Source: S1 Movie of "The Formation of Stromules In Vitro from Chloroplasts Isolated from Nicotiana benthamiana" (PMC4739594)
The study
The authors isolate intact chloroplasts from leaves of Nicotiana benthamiana, settle them on a poly-L-lysine-coated coverslip in a perfusion chamber, add solutions such as a concentrated leaf extract fraction (retained by a 100 kDa filter) or control solutions, and watch chloroplast shape by confocal microscopy. They are interested in stromules, stroma-containing tubules that extend from plastids.

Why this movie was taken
It is a closer look at one stromule, marked by the white arrow drawn on the frames. The plants express NRIP1-Cerulean, a marker of the chloroplast stroma (shown in grey/white); red is chlorophyll autofluorescence, from the thylakoids. One panel, both channels merged. The caption does not name the treatment; it is probably the extract fraction. The printed clock runs from 00:00 to 00:58, read here as minutes:seconds, over 30 frames (about 2 s apart). Scale bar 30 µm.

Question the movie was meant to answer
What are the shape and extent of the arrowed structure, and how do it and the surrounding chloroplasts behave over the recording?

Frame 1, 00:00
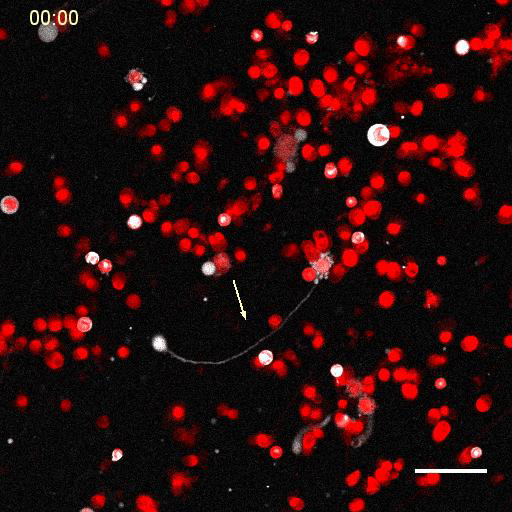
Each chloroplast encloses chlorophyll-bearing thylakoids in soluble stroma, bounded by a double envelope. In leaf cells, plastids extend stromules, envelope-bound tubules filled with stroma and normally free of thylakoids, and other work links their extension and movement to the cytoskeleton. Isolation removes the organized cell around the plastid, so this experiment asks what shapes the envelope can make or keep by itself, or with factors supplied from an extract.

Most plastids here show chlorophyll but little NRIP1-Cerulean. Many have probably lost stroma through ruptured envelopes, although uneven marker expression could contribute. A minority retain stroma as rims, caps or rounded chlorophyll-free bulges, so their envelopes are probably still at least partly sealed.

The arrowed stromule is already extended. It leaves a chloroplast with a ragged, lobed stromal border and sweeps in one smooth curve, about 80 µm along its length, or well over ten chloroplast diameters. It ends in a bright stroma-filled bulb without visible chlorophyll. The bulb holds much more marker than the thin tubule, consistent with its larger volume. Continuous signal suggests one connected compartment but does not prove that stroma flows through it. Two broader, fainter stromal extensions lie near another chloroplast cluster. How any of these formed, and whether the long tubule is anchored, cannot be judged yet.

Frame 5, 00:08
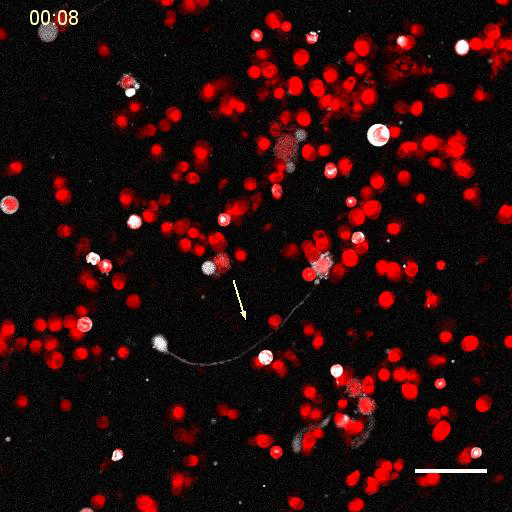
The arrowed stromule keeps its length and single arc over these 8 s, with no visible growth, retraction, branching or beading. Its tubule shifts sideways by only about a micrometre and the bulb varies slightly in outline, so fluid motion or thermal bending of a flexible membrane tube is enough to explain the change. The broader extensions in the other cluster also sway, chiefly at one free end, where a ring-like outline seen until 00:06 blurs at 00:08.

Most chloroplasts stay in place, as expected for organelles stuck to poly-L-lysine. One ragged chloroplast instead moves about 4 µm over successive frames, carrying its stroma-filled bulges with it. A faint, hair-thin stromal tubule curves away from it to a tiny bright tip, clear until 00:04 and then dim, probably as it leaves the optical section. In another part of the field a small, marker-poor chloroplast moves about 2 µm. Both are probably loosely attached and carried by fluid, since free particles change position too and stuck neighbours do not follow, so their displacement gives no evidence of motor-driven transport. The arrowed stromule's steadiness suggests some restraint, but where it is held remains unclear.

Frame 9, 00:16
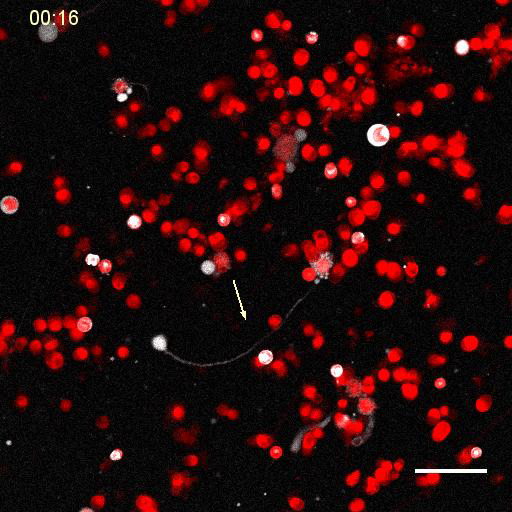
The arrowed stromule remains extended without visible growth or retraction, so over 16 s this long, thin envelope tube is stable enough to hold both its bulb and its arc. The bulb stays in place and looks slightly rounder, while the tubule flexes by about a micrometre near its parent chloroplast. The bulb's fixed position, despite drift elsewhere, favours some attachment there, perhaps to the coated glass, though drag or weak local flow could also steady it.

The ragged chloroplast drifts a further 3.5 µm or so, at about 0.4 µm/s, keeping its stroma-filled bulges in nearly the same arrangement. Its hair-thin tubule is now clearer as a curved tail on the side away from the drift, as expected if fluid carries the body and the flexible tube trails; some of the clarity may come from the tubule entering the focal plane. The small marker-poor chloroplast elsewhere also keeps drifting, by about 2.5 µm.

In the other cluster, one broad extension straightens. The ring at the free end of the other, blurred at 00:08, is sharp again from about 00:12 to 00:16, so it is probably a lasting feature of that end: marker surrounding a marker-poor interior, or a curled tip, that briefly left the optical section.

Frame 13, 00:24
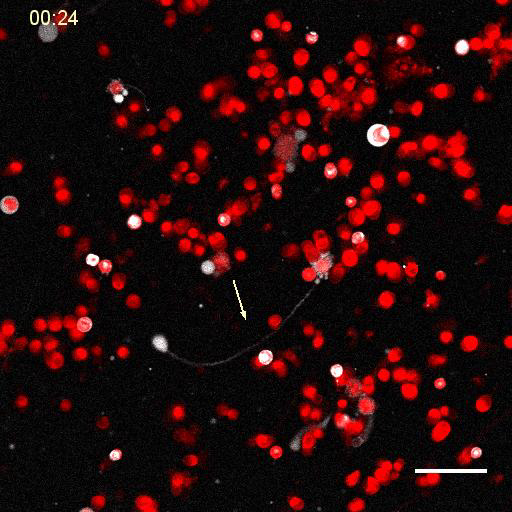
The arrowed stromule again keeps its length, with no visible extension, retraction or beading, so 24 s of stability shows that the detached plastid can maintain this long tubule. The slight kink near its parent chloroplast relaxes into a smoother arc. The half of the tubule nearer the bulb has meanwhile faded to roughly half its starting NRIP1-Cerulean signal, while fixed stromal bodies lost only about a tenth, so bleaching alone does not explain it. That stretch has probably tilted out of the optical section; narrowing or loss of stroma cannot be excluded. The bulb's outline fluctuates slightly, as a soft membrane sac would under fluid motion.

The ragged chloroplast slows, moving about 2 µm at roughly 0.2 µm/s. Its tubule can now be followed for about 15 µm to the tiny bright tip, perhaps a miniature stromal swelling, that was last clear at 00:04. The path was already about 14 µm long near the start, so the tubule has probably swung back into the focal plane rather than grown. Its tip has moved only about 4 µm since 00:00 while the body moved 9 µm, so the tip lags and the tubule between them is being drawn straighter.

The ring at the free end of the broad extension persists, with a more broken outline, while the neighbouring extension bends again.

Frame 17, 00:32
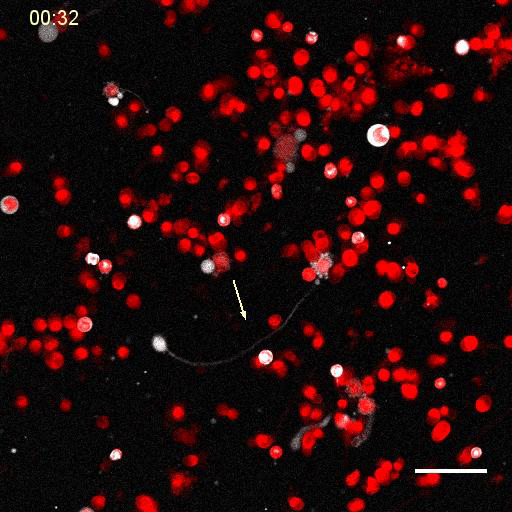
The arrowed stromule is flexible but stable: its thin tubule bows into a shallow S-bend near the parent chloroplast, while its overall length, the remaining arc and the bulb's position are essentially unchanged. A similar kink appeared and relaxed earlier, so this is reversible bending of an envelope tube, probably by local fluid motion, rather than growth or retraction.

The ragged chloroplast drifts another 2 µm at about 0.25 µm/s, much as before, but the tip of its fine tubule moves only about 1 µm. The tubule straightens as body and tip separate while its traced length stays near 15 µm, so its end may be attached or strongly held by drag; the earlier picture of a freely trailing tail is therefore less certain. Straightening accounts for the separation without requiring new tubule.

The small marker-poor chloroplast elsewhere, drifting since the start, moves about 3 µm more, and a patchy marker-bearing rim comes into view as it goes, perhaps because it turns. Its continued motion favours loose attachment over a stromule-specific force. The broad extensions keep flexing, one becoming more sinuous.

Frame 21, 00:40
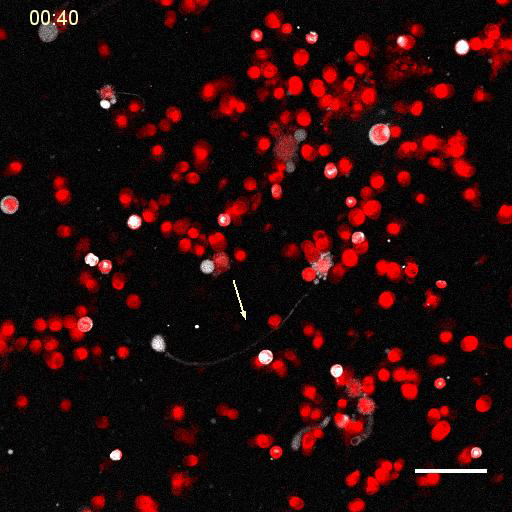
One large, rounded chloroplast, until now packed with stroma, abruptly starts to lose its NRIP1-Cerulean. Its signal is steady through 00:36; by 00:38 it has fallen by about a fifth and by 00:40 by over two fifths, at least, since the display was saturated before. A faint marker haze appears around it at 00:38, stronger on one side, while neighbouring stromal bodies hold steady. The envelope has probably ruptured, releasing soluble stroma, perhaps through a breach on that side; a focal shift would not readily explain the haze. Chlorophyll now shows across most of the outline, but bright marker may have hidden part of it, so it is uncertain how far the thylakoids spread. This supports the earlier inference that many marker-poor chloroplasts had leaked.

The arrowed stromule keeps its extent and bulb, and its S-bend eases. Its junction with the parent chloroplast fades, probably by leaving the optical section, as the rest shows no recoil.

The ragged chloroplast drifts about 2 µm and turns by roughly 20 degrees, swinging its bulges around the body. Its tubule bends and the tip follows by roughly 1.5 µm, which weakens the idea of a firm tip attachment. The small drifting chloroplast nearly pauses. The ring on the broad extension remains, sharply outlined at 00:40.

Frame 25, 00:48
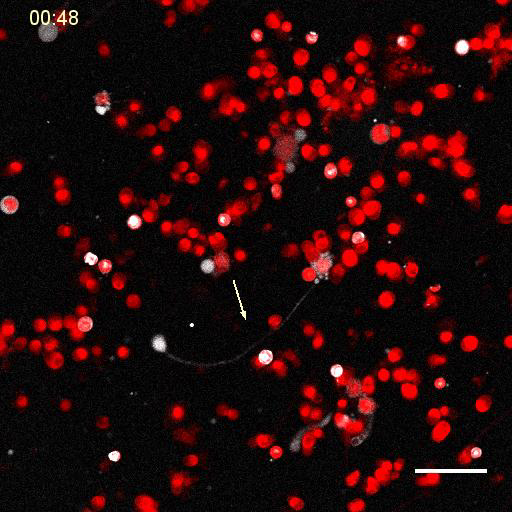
The ruptured chloroplast goes on losing stroma: its NRIP1-Cerulean falls smoothly to about a fifth of its earlier level by 00:48, leaving a faint rim, while the chlorophyll disc stays in place. The loss since 00:38 follows roughly one exponential, with a time constant of about 6 s. Free diffusion out of a wide-open organelle this small should take well under a second, so the marker is probably escaping through a limited breach. The haze outside also fades as the marker disperses. The thylakoids outlast the soluble stroma, leaving this plastid increasingly like its many marker-poor neighbours.

The arrowed stromule remains extended, with its bulb in place. Its tubule bends slightly near the parent chloroplast around 00:44, then smooths again, and the faded junction can be traced once more almost to the stromal border. That supports a focal explanation for the fading rather than detachment.

The ragged chloroplast drifts about 3 µm further with its bulges, and its fine tubule becomes almost invisible. A faint spot in line with the tip's path persists beyond a neighbouring chloroplast, so the tubule has probably left the optical section rather than retracted. The small drifting chloroplast moves about 3 µm more and comes to rest against, or over, another chloroplast.

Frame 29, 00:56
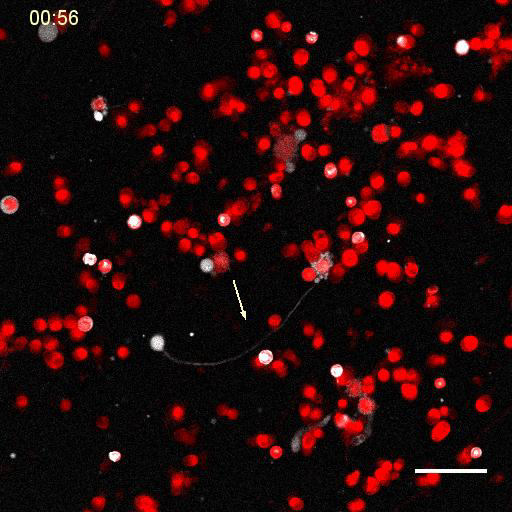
The arrowed stromule holds its extent through 00:56, so the detached plastid has maintained this roughly 80 µm tubule for almost the whole recording without visible growth, retraction or branching. The tubule can again be followed as one smooth arc, from the parent's lobed stromal border to the bulb, and its dimmed half nearer the bulb has brightened slightly since about 00:42. This strengthens the focal explanation for the earlier fading, though not all the signal returns, and continuity makes detachment unlikely. The bulb shifts by less than a micrometre, still within passive membrane flexing.

The ruptured chloroplast loses its last visible stromal rim while its chlorophyll disc stays put. The signal approaches background along the same smooth decline, which fits continued leakage through the breach.

The ragged chloroplast drifts another 2.5–3 µm and its bright bulge reorients, with a small lobe now visible beside it. Its fine tubule reappears faintly, extending about 7 µm toward a neighbouring chloroplast, and a bright spot matching its tip showed on the far side of that chloroplast at 00:52. Both favour movement through the optical section over retraction.

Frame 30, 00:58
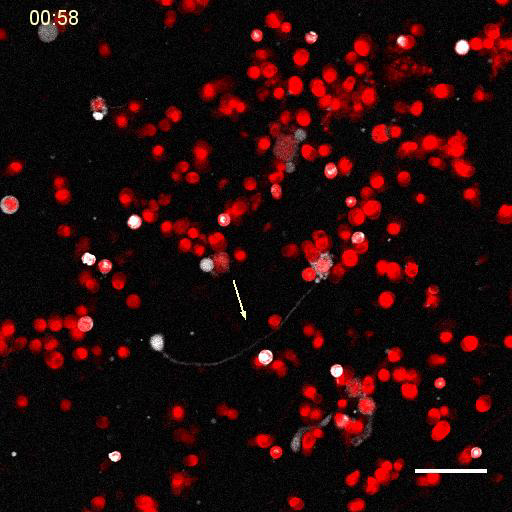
The arrowed stromule ends the recording essentially as it began: one unbranched arc of roughly 80 µm from the parent's lobed stromal border to a bulb lacking chlorophyll. Over these last 2 s the bulb changes only slightly in outline and the tubule stays continuous. Through nearly a minute, the isolated plastid has kept this extension without visible growth, retraction or fragmentation, so maintaining it for that long does not require an intact cell. How it formed, and whether the extract or cytoskeletal remnants help hold it, remains open, because the movie starts after extension and shows neither filaments nor a control.

The ragged chloroplast moves less than half a micrometre, keeping its bulges, and its fine tubule still reaches toward the neighbouring chloroplast. This again argues against retraction. The broad extensions keep flexing, and the ring at one free end is less distinct but still present, as it has been in nearly every frame; this favours a lasting marker-poor interior or curled tip over a chance section. Most other chloroplasts stay put.

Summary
Isolated chloroplasts hold thylakoids and soluble stroma inside an envelope that can form tubules, bulges or bulbs. At 00:00 one chloroplast already carries a roughly 80 µm stromule ending in a chlorophyll-free, stroma-filled bulb. The stromule keeps its length to within about 3% until 00:58, while its tubule bends near the parent and relaxes (an S-bend at 00:32, eased by 00:40), as a flexible membrane tube in moving fluid would. The half nearer the bulb dims by about half over the first 24 s and later recovers slightly, probably through a focal change.

Most chloroplasts are marker-poor and stay stuck to the coverslip. A loosely held, ragged one drifts about 19 µm, at roughly 0.2–0.5 µm/s, probably carried by fluid, and keeps its bulges. The bright tip of its roughly 15 µm fine tubule moves only about 7 µm, so the tubule is first drawn straighter and then trails. A small marker-poor chloroplast drifts about 13 µm and ends against, or over, another. Two broader, fainter extensions flex throughout.

Between 00:36 and 00:38 one stroma-packed chloroplast begins losing its NRIP1-Cerulean, with a transient haze around it, probably through envelope rupture. The signal declines smoothly, with a time constant of about 6 s: a faint rim persists at 00:48 and is gone by 00:56, while a chlorophyll disc remains. Envelope tubules therefore persist for at least a minute without an intact cell, but stroma is kept only while the envelope holds.

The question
The arrowed structure is one thin, unbranched stromule, continuous in signal from the parent's lobed stromal border to a bulb about 6 µm across. It spans about fifteen chloroplast diameters. Frames 00:00, 00:16, 00:32, 00:48 and 00:58 show the same overall arc, with only slight bending and about a micrometre of bulb movement by the end. Most neighbours stay put; exceptions are the two drifting chloroplasts, the flexing extensions and the one that loses stroma (compare 00:36 with 00:48).

The movie answers shape, extent and behaviour clearly in this optical section. It cannot show how the stromule formed, what holds it, or whether the treatment caused it. A minute is also short: in another recording of this study, stromules in solution bead and recoil over several minutes.

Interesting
1. The ruptured chloroplast loses stroma over about 20 s, along one roughly exponential decline, much slower than free diffusion from an open sac of this size. Escape through a limited breach is the simplest explanation. Stromal loss is fairly certain; the mechanism is a guess, and display saturation before rupture hides the true starting level. Faster, unsaturated imaging with an envelope marker and stromal proteins of different sizes would test it.

2. The long stromule does not retract. In leaf cells, microtubule depolymerisation makes stromules retract and actin filaments anchor them (PMC5815851). Here low membrane tension, adhesion of the bulb to poly-L-lysine, or retained filaments could hold it. The stable length is certain, the cause unknown, and the dimming leaves some loss of stroma from the tubule possible. Severing the tubule by laser, pulling the bulb with optical tweezers, changing the coating, or labelling and depolymerising actin and microtubules would separate these.

3. The broad extensions are several times wider than the arrowed tubule yet dim, and one end looks ring-like in nearly every frame (clear at 00:00, 00:16 and 00:40). They may hold diluted stroma after partial leakage, or enclose a marker-free space; the persistence makes a chance section less likely. Confidence in the cause is low. Z-stacks with envelope and stromal markers, plus photobleaching to test connection to the chloroplast, would help.

